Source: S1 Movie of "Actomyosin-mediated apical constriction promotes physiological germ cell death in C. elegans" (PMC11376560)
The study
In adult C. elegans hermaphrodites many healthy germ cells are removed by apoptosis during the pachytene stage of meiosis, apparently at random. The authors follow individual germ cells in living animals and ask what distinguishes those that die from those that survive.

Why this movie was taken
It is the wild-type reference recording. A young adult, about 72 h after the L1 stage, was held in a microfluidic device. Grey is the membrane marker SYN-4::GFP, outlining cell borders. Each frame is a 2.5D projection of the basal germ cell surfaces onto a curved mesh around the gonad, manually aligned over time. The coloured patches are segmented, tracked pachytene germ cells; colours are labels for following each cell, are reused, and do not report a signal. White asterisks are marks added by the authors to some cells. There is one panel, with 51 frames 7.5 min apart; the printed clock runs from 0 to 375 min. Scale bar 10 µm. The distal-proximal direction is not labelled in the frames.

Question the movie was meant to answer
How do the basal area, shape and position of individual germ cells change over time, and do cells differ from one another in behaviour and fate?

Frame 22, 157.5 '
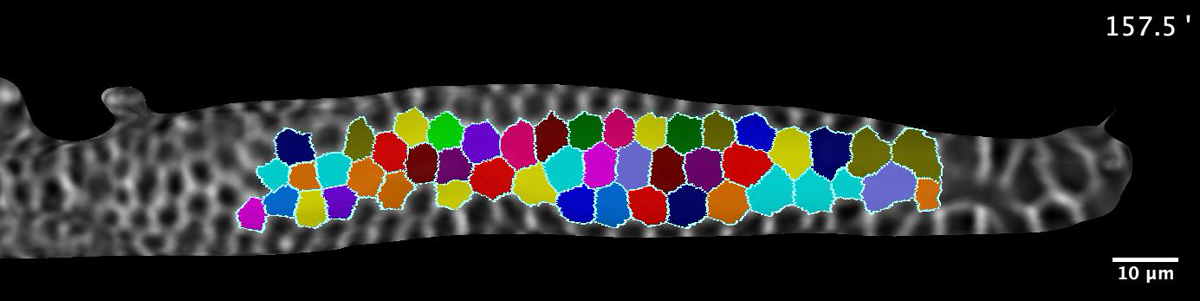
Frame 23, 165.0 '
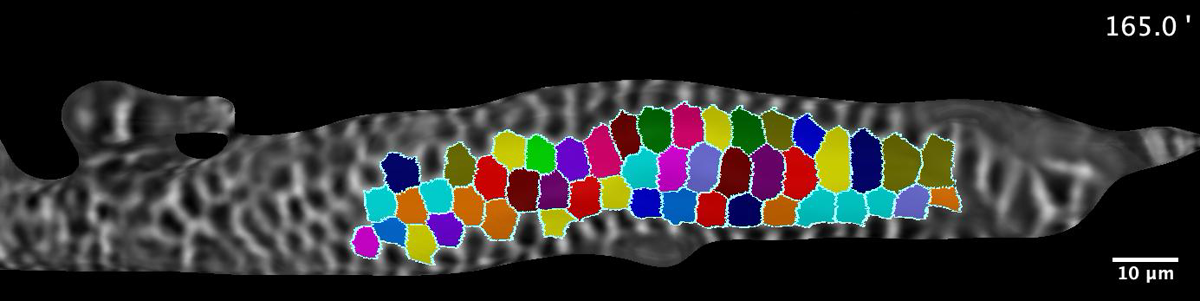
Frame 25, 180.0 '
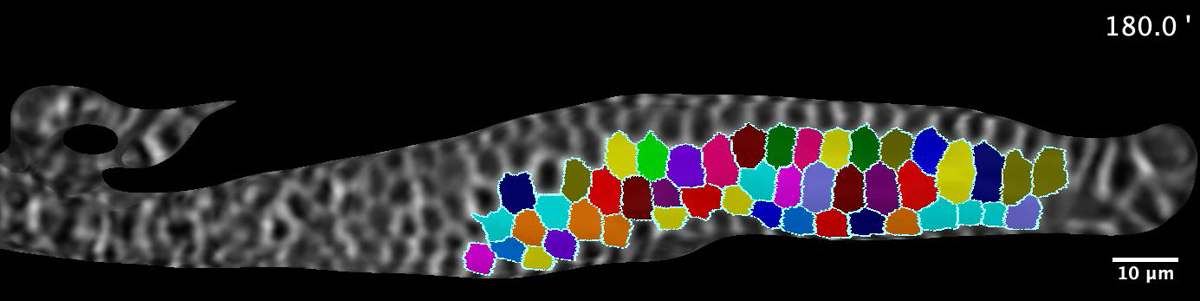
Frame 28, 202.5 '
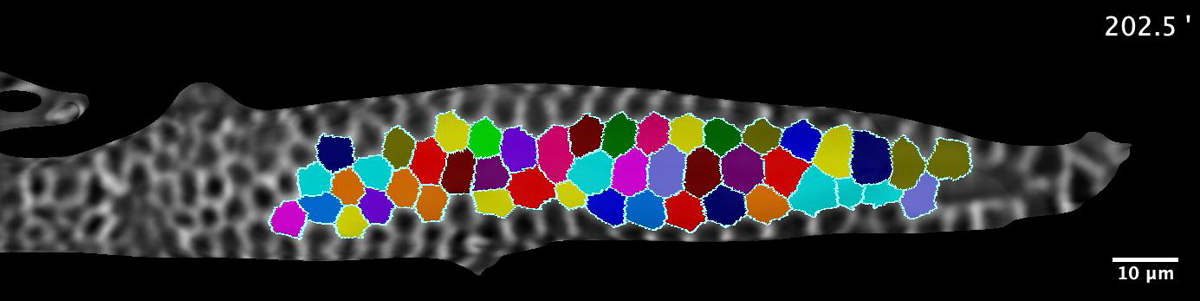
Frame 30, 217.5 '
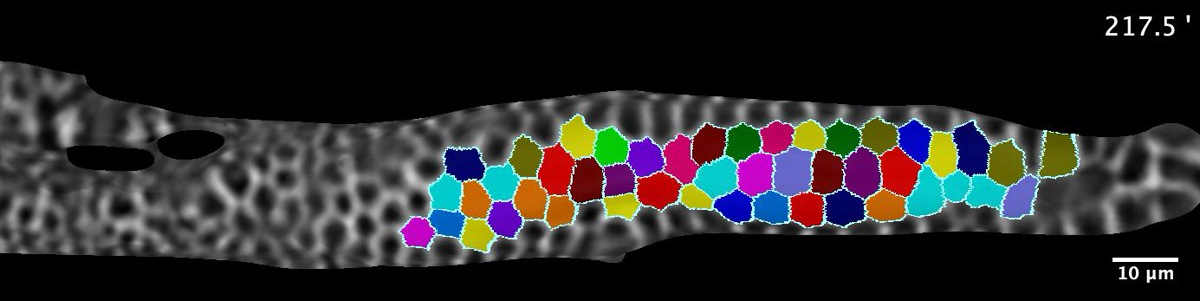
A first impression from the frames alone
Lasting size losses in separate doomed cells begin around the strongest squeeze, as if strain acted as a ratchet. Seen: at 165 min the row shortens from about 107 to 93 µm. The mid-row cell falls from 25 to 17 and then 15 µm² as the tissue relaxes, and the distal member of the small pair falls from 27 to 22 and later 12-15 µm². The large penultimate cell falls from about 40 to 19, rebounds to 33, then stays at or below 23 µm² from 195 min. Many neighbours recover. The mid-row cell lies tens of µm from the others, so a purely local cause is less likely. Inference: compression may expel cytoplasm through bridges. Most cells refill, but those past a critical size or with unfavourable bridge tension may not. Shared timing in one animal may be chance.

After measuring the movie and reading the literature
Dying germ cells' shrinkage coincides with one squeeze
In one worm, three of the seven tracked germ cells that later died lost about half their visible surface around one episode of gonad bending, but the other four did not, and once the flattening shared with surviving neighbours is removed the three losses are gradual and no longer simultaneous, so a mechanical trigger is not shown.

The decisive tests, on-mesh areas from several worms and imposed compression, could not be run here. The timing tests that could be run mostly went against the claim.

In the adult gonad many germ cells shrink and die. The first reader saw three doomed cells lose size near 165 min, when the row shortened, and suggested strain acts as a ratchet. I tracked all 50 coloured cells of this one worm.

What is seen: 3 of 7 starred cells lost 50-58% lastingly around this time, while survivors changed by a median of +0.8% and none lost more than 28%. On raw areas all three step at 165 min.

Much of that sharpness is shared with the tissue. Surviving lower-row cells fell to 0.74, 0.59 and 0.64 of prior area at 165, 180 and 195 min while upper cells held or grew, which suggests bending or tilt seen in a flat view (inference). Corrected by the lower row, the steps part to 172.5, 180 and 195 min, within gradual losses starting at 135-142.5. Nor was this the strongest squeeze: the 15-min one was as short and left 0 of 50 cells with a lasting loss above 20%, on a two-frame baseline.

The other 4 of 7 doomed cells step in unsqueezed frames. Exact-frame tests on raw steps are nominally positive (P=0.019 clustering; P=0.041 alignment) but vanish with a one-frame tolerance or if the pair 9.5 µm apart counts once (P=0.15-0.88). From lasting loss to disappearance took 90-127.5 min, against 67.5-112.5 in the others, so nothing was hurried.

Evidence the other way: about half the area is still lost after correction; dip and later loss correlate weakly in survivors (rho 0.36); unstarred cell 18 drops lastingly just after the 255-min squeeze. In the ced-3 mutant no clear cluster of lasting losses followed squeezes, but tracking was incomplete and these cells cannot die by CED-3.

The source paper reports shrinkage 1-2 h before corpses and plots area against position or corpse time (Figs 1, 2, S1, S2), never against movement in what I read. Chartier et al. raised death from 3/21 to 10/19 by pumping cytoplasm out, so a mechanical trigger is plausible but untested here.

Commitment: ordinary pre-death shrinkage coinciding with a bending episode, about 75%; a strain-set ratchet, about 8%. Volume, bridges and flow were not observed, and nothing here extends beyond seven cells of one worm.

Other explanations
1. Strain ratchet (squeezing expels cytoplasm; small cells fail to refill), about 8%. For: 3 of 7 raw steps at 165; survivor correlation rho 0.36; cell 18 after 255 min. Against: 4 of 7 step in unsqueezed frames; 15-min squeeze harmless in 50 of 50 cells by the 20% criterion; of 22 survivor cell-frames with dips of 30% or more (12 cells, several repeated), all but one were later within 26% of prior area, the exception being cell 18 at -31%. Persistent tilt could also give the correlation.
2. Squeeze hastens cells already declining, about 12%. For: mid-row cell drifts down before 165 (-4.7%/h, P=0.003); corrected ramps start at 135-142.5. Against: shrink-to-end interval not shortened; no test separates this from chance. The distal cyan and lavender cells have no significant earlier trend over frames 1-22 (P=0.95, 0.17).
3. Pure projection or segmentation artefact, about 5%. For: flat view, about 10% of meshes needed repair. Against: losses persist once the lower row is back to 1.00 at 202.5 min, and the authors star all three as apoptotic.
4. Coupling between the adjacent lavender and cyan cells and their dying neighbours: not tested; cannot cover the mid-row cell.

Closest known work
PMC8548275 (Chartier 2021; opened), nearest: pumping cytoplasm out of single germ cells for 15-20 min raised commencement of apoptosis within 3 h to 10/19, against 3/21 controls. Same: transient mechanical volume loss can commit a cell. Differs: targeted pumping in paralysed worms; no natural movement, no synchrony.
PMC11376560 (source; opened): same cells, shrinkage before death; no link to gonad deformation found.
PMC6053125 and PMC6224597 (abstracts only): binucleate cell removal; corset tension. Neither abstract mentions this.
What is left as new: only an unproven timing coincidence in 3 of 7 cells of one worm.

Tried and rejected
Raw single-step times as onsets: rejected, since correction by the lower row moves all three. Whole-row span as the only strain measure: supplemented by lower-row compression because rows behave oppositely. First S2 tracking run gave no output; rerun in two parts, many tracks lost. In S2, cells 25 (-33 to -34%) and 26 (-35%) had brief lasting-loss hits and three cells dipped 40-49% in one squeezed frame; not checked by eye, may be tracking errors. Positive control: the loss measure also picks out the other doomed cells in its range, at their own times. Unstarred late losses: cell 10 from about 322 min, cell 29 from 337.5, cell 18 at 262.5; only 18 follows a squeeze directly. Raw membranes under the colour patches cannot be seen, so the authors' outlines were not checked. Tracking lost cells 15 and 17 late (after 322 and 367 min), outside the window.

